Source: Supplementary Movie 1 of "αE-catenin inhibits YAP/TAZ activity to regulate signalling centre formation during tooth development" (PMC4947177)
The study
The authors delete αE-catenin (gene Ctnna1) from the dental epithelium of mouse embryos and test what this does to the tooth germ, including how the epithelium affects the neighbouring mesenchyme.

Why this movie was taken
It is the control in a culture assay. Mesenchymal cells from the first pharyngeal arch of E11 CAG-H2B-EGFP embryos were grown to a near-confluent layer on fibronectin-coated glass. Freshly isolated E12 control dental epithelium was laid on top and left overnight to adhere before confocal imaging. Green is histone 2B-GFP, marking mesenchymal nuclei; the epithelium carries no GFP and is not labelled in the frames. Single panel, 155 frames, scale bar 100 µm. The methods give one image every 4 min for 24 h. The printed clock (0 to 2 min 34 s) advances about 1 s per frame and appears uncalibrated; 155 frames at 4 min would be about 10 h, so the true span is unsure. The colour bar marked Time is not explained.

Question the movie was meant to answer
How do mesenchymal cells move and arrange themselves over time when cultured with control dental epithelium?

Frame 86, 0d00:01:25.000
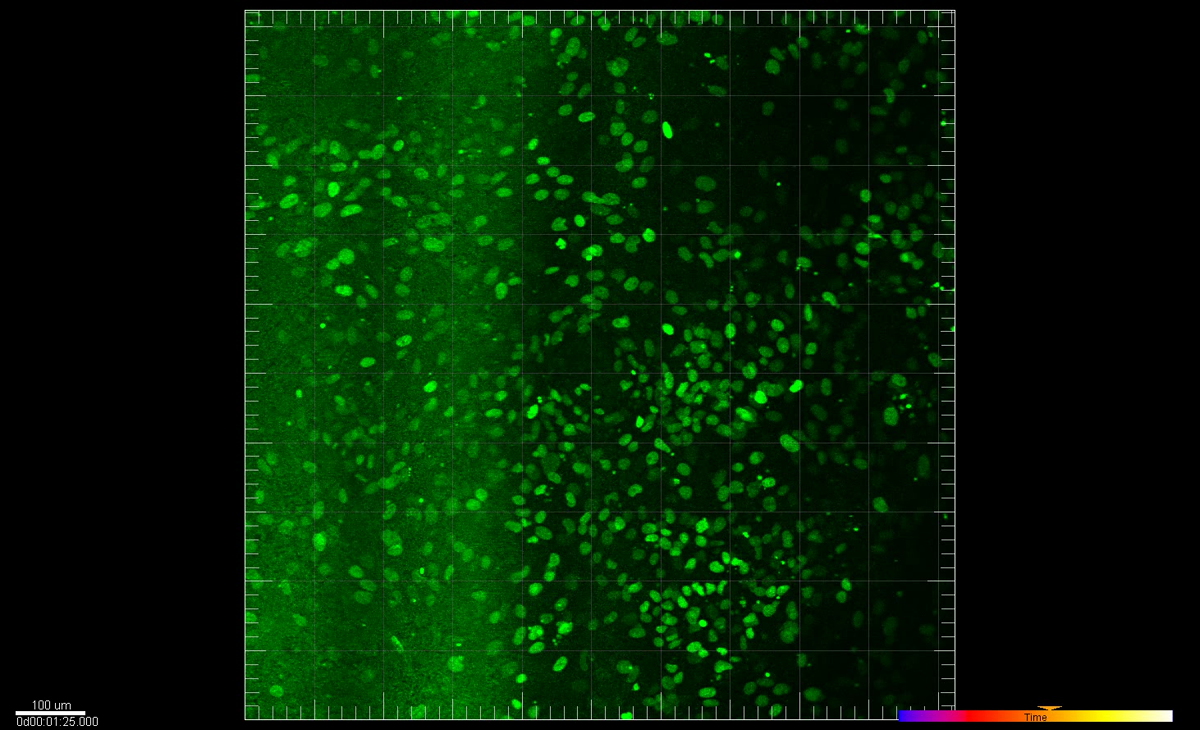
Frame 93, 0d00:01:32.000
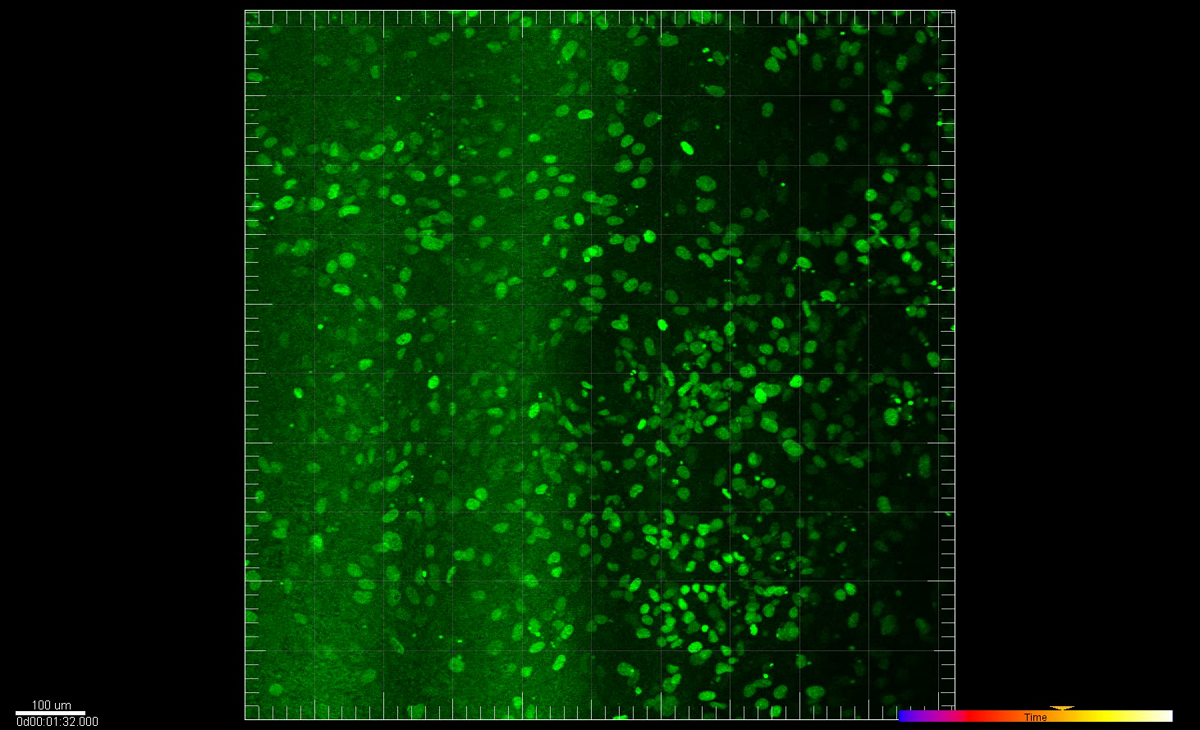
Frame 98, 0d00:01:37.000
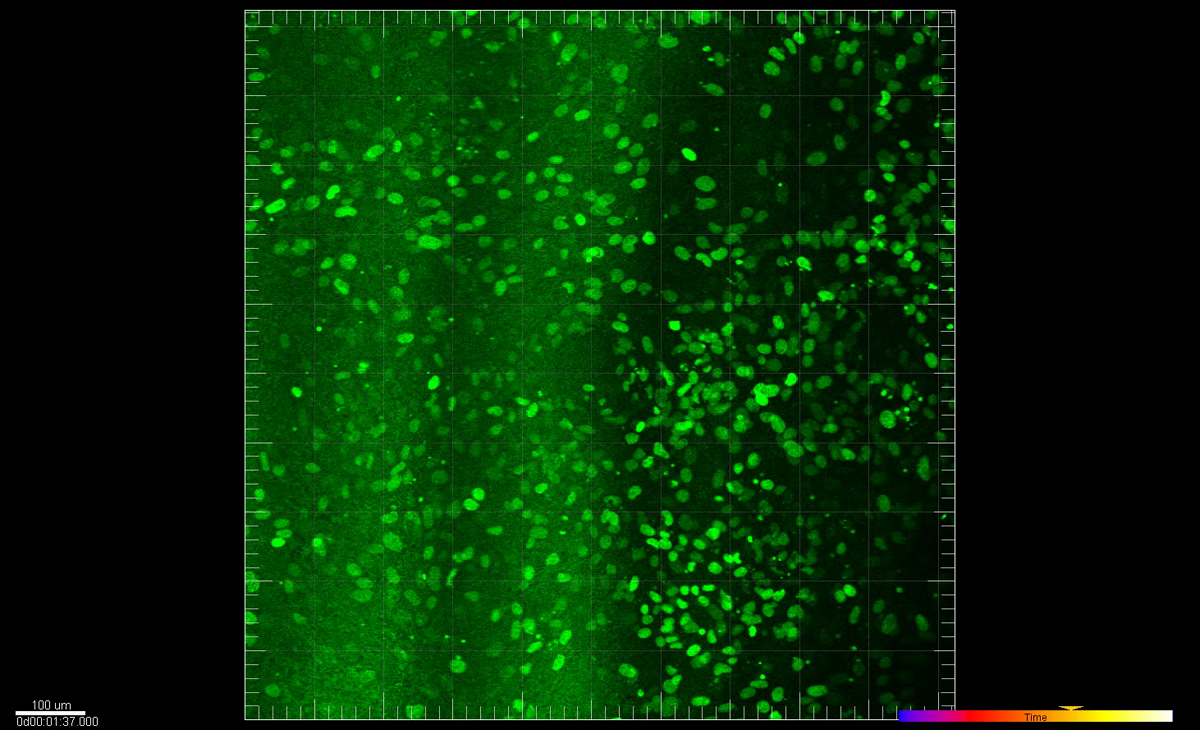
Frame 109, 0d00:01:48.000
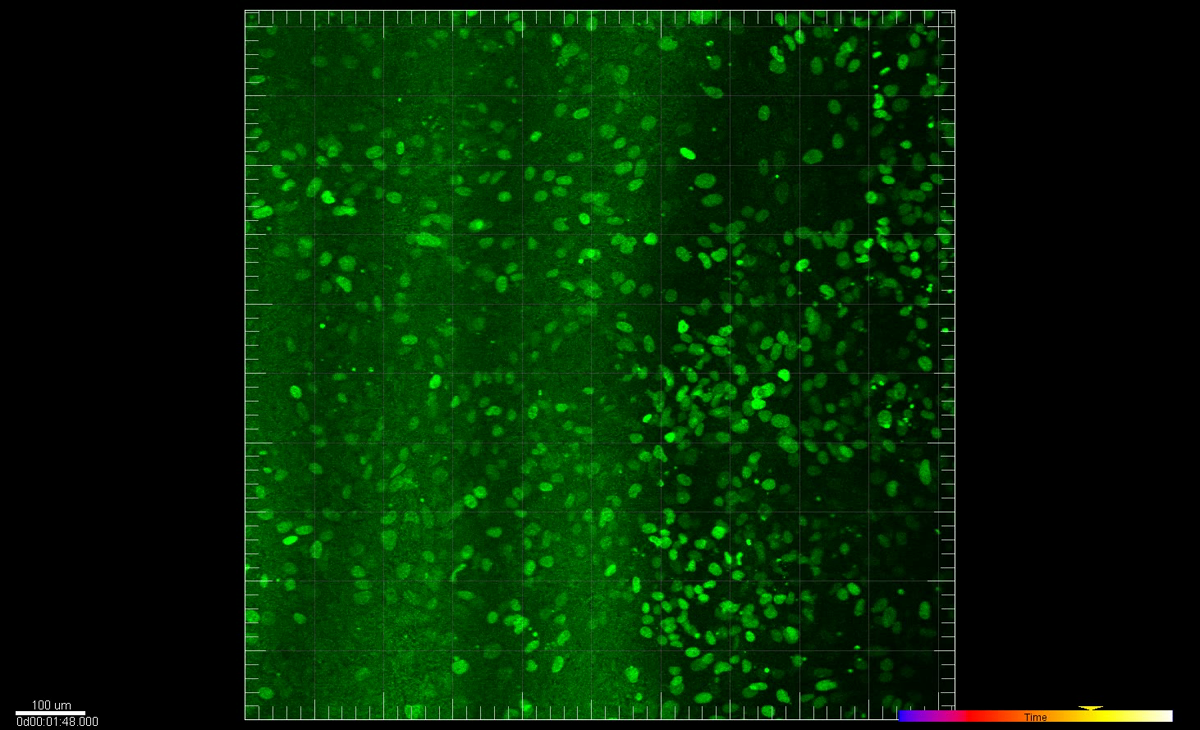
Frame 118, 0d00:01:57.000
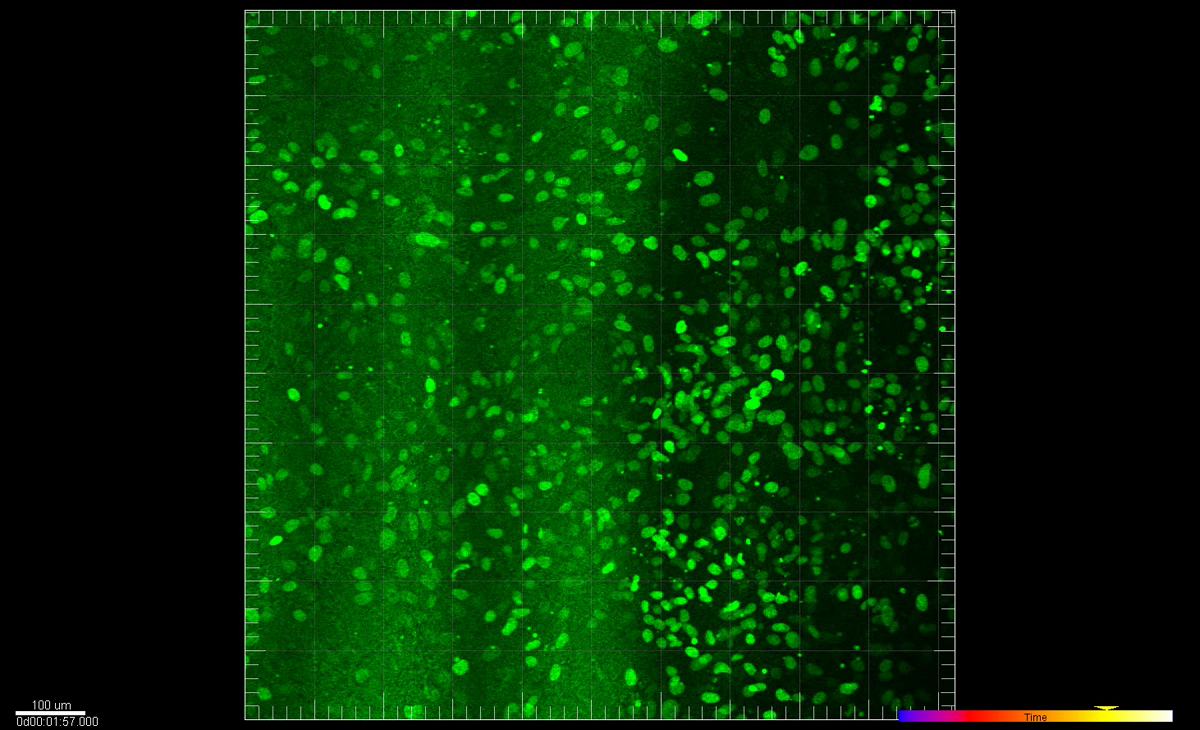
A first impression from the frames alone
A bright pair of touching nuclei stays together for hours, then collapses into one upright clump. Seen: two unusually bright, rounded nuclei lie side by side at almost the same place from about frame 84 to 146, while neighbours rearrange. By frames 150-155 that site holds the bright upright clump in note 13, so the clump may be the end of a long-lived pair and not a chance meeting of crawling cells. Known: sister cells of motile mesenchyme often separate after division, whereas a binucleate cell cannot. Inference: a binucleate cell (failed cytokinesis or fusion), strongly adherent sisters, or one cell engulfing another could give a stable doublet. The final change could be nuclear overlap, entry into mitosis or early death.

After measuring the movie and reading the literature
Twin nuclei stay paired; the collapse is overlap
In a dish of mouse jaw mesenchyme, one pair of similar nuclei stays side by side for nearly the whole film, possibly as one cell with two nuclei, and its apparent final collapse is a third nucleus moving onto one of them.

The first reader was right that two bright nuclei stay together, and wrong about how the story ends. Everything here concerns one pair in one movie, and what joins the two nuclei cannot be tested: no membrane is labelled and no z-stack is available.

The pair lies in the sparse left field and is already there in frame 1, not from frame 84. Its spacing is 13.8 +/- 0.8 pixels in 145 of 145 tracked frames, and it does not divide. The two nuclei also move together: their shared motion exceeds that of about 99% of 145 other close track pairs. Of 177 close pairs in the interior of the field, 56 were seen to part and two persisted, this being the tighter; the tracker lost the other 119, so this gives rarity only roughly.

These features suggest one cell with two nuclei. Sister cells that stay attached are the main rival. Of 14 filmed divisions, none became a recognisable tight pair within 30 frames; about seven kept a clear gap and the others could not be followed. None of the 14 showed a failed division either. The brightness match is weaker support than it seems: 25 of 174 near neighbours match within 5%. I put a binucleate cell at about 60% and attached sisters at about 30%. The cause, presumably a failed division before filming, is inference.

The "collapse into one upright clump" is seen to be overlap. A third nucleus, to the right from about frame 125, moves left at about 149, touches at 150, lies between the two at 151 and covers the lower one from 152; the upper nucleus remains separate to frame 155. The combined signal is 0.97 of its earlier value while nearby controls rise to 1.12, so it is roughly kept but not proven equal. The pair does tighten just before contact. I see no mitosis, death or nuclear fusion, but whether the third cell passes over or is taken in is unknown, because the film stops.

The mutant-epithelium movie gives no convincing match (0 of 1). The authors' tracked version marks all three nuclei, then loses them at the overlap.

The source passages, Figure 5 and supplement text do not mention paired nuclei. Cultured mouse embryonic fibroblasts are already reported to become binucleate spontaneously, mostly by failed cytokinesis. One probable case in first-arch mesenchyme is ordinary. Its practical use is a warning: overlapping nuclei can break automatic tracks and look like a nuclear event.

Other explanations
1. Two sister cells still attached or bridged: explains spacing, shared drift and similar brightness. Weakened, not excluded, by the 14 filmed divisions, which cover only 30 frames. About 30%.
2. Two unrelated, poorly moving cells: 1 other of 177 close pairs also persisted, and the pair moves a little less than typical (20-frame rms 4.2-4.9 against median 5.4 px). Shared motion argues against. About 6%.
3. Cell fusion or cell-in-cell: pair exists at frame 1; no crescent-shaped or degraded nucleus seen. About 4%.
4. For the end: entry into mitosis, death or nuclear fusion of the pair. The third nucleus is followed in and the upper nucleus remains. About 4%. Whether the third cell passes over, or is taken in, is untested, because the film stops 4-5 frames after contact.

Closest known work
Nearest: PMC13147676 (opened by passages). Cultured primary mouse embryonic fibroblasts become binucleate spontaneously, close to 30% by passage 5; >80% of genome-doubling events were cytokinesis failures in live imaging, and some cells stayed binucleate. Same: primary mouse embryonic cells of mesenchymal type, lasting two-nucleus cells. Differs: passaged fibroblasts, and the failed divisions were filmed. What is left as new here: one probable, unproved case in E11 first-arch mesenchyme beside dental epithelium.
PMC3847935 (opened by passages): up to 20% binucleate in equine tendon fibroblasts, about 2% in human fibroblasts and under 3% in equine palate fibroblasts; touching nuclei of similar size are used as the sign. Differs: fixed cells, other species.
Abstracts only: PMC5101832 (stem-cell fusion or entosis) and PMC9712539 (binucleate human marrow mesenchymal cells).

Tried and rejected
Another bright doublet at about (760,392) forms by contact after about frame 96 and is a different site. No matching pair on the right. A first persistence census shared detections and a second was contaminated by frame tick marks; both replaced by a check. After frame 151 automatic tracks of the pair merge, so those frames were read by eye. My earlier claims that brightness matched more closely than 98% of random pairs, and that total signal was conserved, were cut back: near neighbours match more often, and control boxes rose 12% while the three nuclei fell 3%. The single filmed division used earlier was replaced by 14; the detector that found them also picked up debris and resting pairs, which were removed by eye.

